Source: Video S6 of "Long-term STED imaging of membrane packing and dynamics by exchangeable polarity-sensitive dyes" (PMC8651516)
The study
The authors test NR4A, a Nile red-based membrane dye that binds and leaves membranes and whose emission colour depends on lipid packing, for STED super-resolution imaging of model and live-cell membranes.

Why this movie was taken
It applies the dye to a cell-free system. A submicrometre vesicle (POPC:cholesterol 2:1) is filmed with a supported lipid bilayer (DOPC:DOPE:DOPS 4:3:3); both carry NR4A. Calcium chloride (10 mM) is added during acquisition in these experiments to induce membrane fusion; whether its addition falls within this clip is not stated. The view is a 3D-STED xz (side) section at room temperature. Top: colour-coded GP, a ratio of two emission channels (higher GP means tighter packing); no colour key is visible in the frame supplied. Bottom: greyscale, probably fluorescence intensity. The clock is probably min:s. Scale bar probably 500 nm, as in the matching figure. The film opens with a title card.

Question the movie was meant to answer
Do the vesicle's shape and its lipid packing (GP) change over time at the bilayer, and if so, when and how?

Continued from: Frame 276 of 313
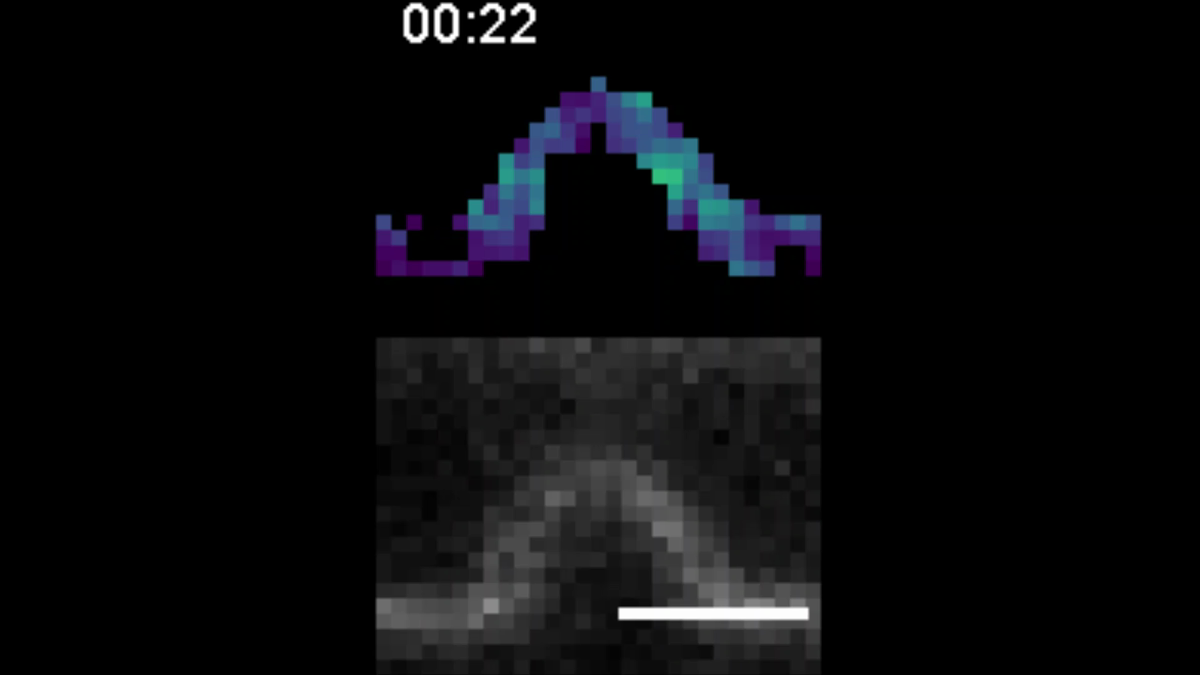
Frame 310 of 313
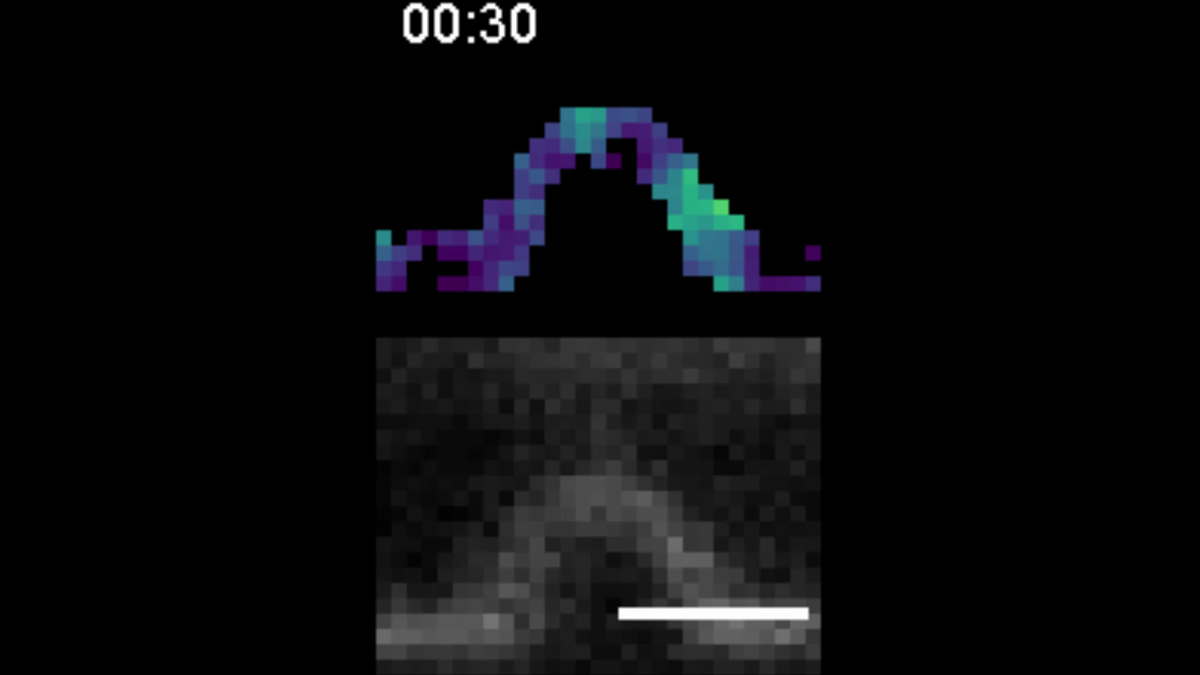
The merged membrane has settled into a long-lived bulge: from 22 to 30 s it stays about 0.35 µm high, with its feet about 0.55–0.6 µm apart, a 0.3 µm gap between their inner edges, and no membrane visible beneath the lumen. The apex and bilayer sink together by roughly 0.05 µm, so this is probably focus drift rather than further collapse. The fast remodelling was over by about 16 s. Full flattening probably stalls because the supported bilayer has little room for the vesicle's extra lipid, while drag against the support, perhaps with calcium pinning PS, slows spreading and water escape. Such arrest is not peculiar to this vesicle: in the companion giant-vesicle recording, the dome left after its base opens persists for over 14 minutes.

GP rises and falls without a trend, but the walls stay above the bilayer and one wall usually reads tighter than the other. Mixing may be incomplete. Yet the companion 3D-STED recording also shows domes above the flat bilayer's GP long after joining, while the confocal giant-vesicle dome matches its bilayer, so part of the difference may come from orientation, curvature or the support. The apex reaches intermediate GP at several time points, such as 27 s, so its lower reading is an average tendency rather than a fixed feature. Overall, the shape and the earlier GP fall support fusion followed by arrested collapse; contact-zone rupture remains possible.

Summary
Two protein-free membranes meet: a cholesterol-ordered vesicle and a loosely packed supported bilayer containing PS and PE. Calcium can bind PS and promote adhesion, while PE favours the curved intermediates of fusion.

From 0 to 2 s the vesicle sits docked and closed, with wall GP near 0.8 of the scale, far above the bilayer (assuming the usual colour order). Wall GP starts to fall at 3 s. At 4 s the narrow contact becomes a broad base, and GP in the upper walls is down to about 0.5. The base thins at 5 s, and by 6–7 s it has a gap where the walls run into the bilayer, forming an omega-like shape. Between 7 and 8 s the walls close into a dome about 0.5 µm high, which drops to about 0.35 µm between 12 and 13 s. The base gap widens slightly until about 16 s, and a bell-shaped bulge then persists to 30 s. Wall GP reaches about 0.3 by 16 s and levels off, still above the bilayer's 0.1.

This order, with packing lost before the base opens, fits hemifusion, then full fusion, then collapse that stalls, probably because excess lipid and trapped water spread slowly. Contact-zone rupture could leave a similar outline.

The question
Largely answered. The vesicle's shape clearly changes: closed at 0 s (frame 181), broad-based at 4 s (frame 199), open at its base by 7 s (frame 211), a dome by 8 s (frame 216), lower by 13 s (frame 237), and a stable bulge at 30 s (frame 310). Packing also changes, mostly between 3 and 16 s, though single time points scatter. Bleaching does not readily explain it: the walls dim by about half while the flat bilayer keeps its brightness. In the companion giant-vesicle recording, GP likewise falls to the bilayer's level before the base opens. The movie supports fusion with extensive lipid mixing, but it cannot prove a fusion pore or show that calcium triggered it.

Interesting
1. *Packing falls before the base opens.* GP drops at 3–4 s, with the base visibly open only at 5–7 s, suggesting hemifusion first. Moderate confidence, because the lead is only a few seconds and a nanometre pore would be invisible. A lumen dye and a label confined to one leaflet would test this.

2. *Missing membrane.* If the section is central, a vesicle about 0.9 µm wide has roughly 2.5 µm² of membrane, several times the final bulge. The rest may have entered the bilayer, or the vesicle's top may have pinched off. Low confidence, because movement out of the section remains possible. A taller, volumetric view would test this.

3. *Arrested collapse.* The bulge lasts over 10 s, and the companion giant-vesicle dome over 14 minutes. It may be held by limited room in the bilayer, drag or calcium pinning PS. Its persistence is fairly certain; its cause is not. Chelating calcium, or using a bilayer patch with free edges, could separate these.

4. *Walls stay above the bilayer.* From 16 to 30 s the walls keep higher GP than the flat membrane, and the same wall is higher at most time points. Domes in the companion 3D-STED recording do likewise, so dye orientation, curvature or the support may matter as much as restricted lipid exchange. The difference is fairly certain; its cause is not. Rotated polarisation and a vesicle of matching composition would test it.

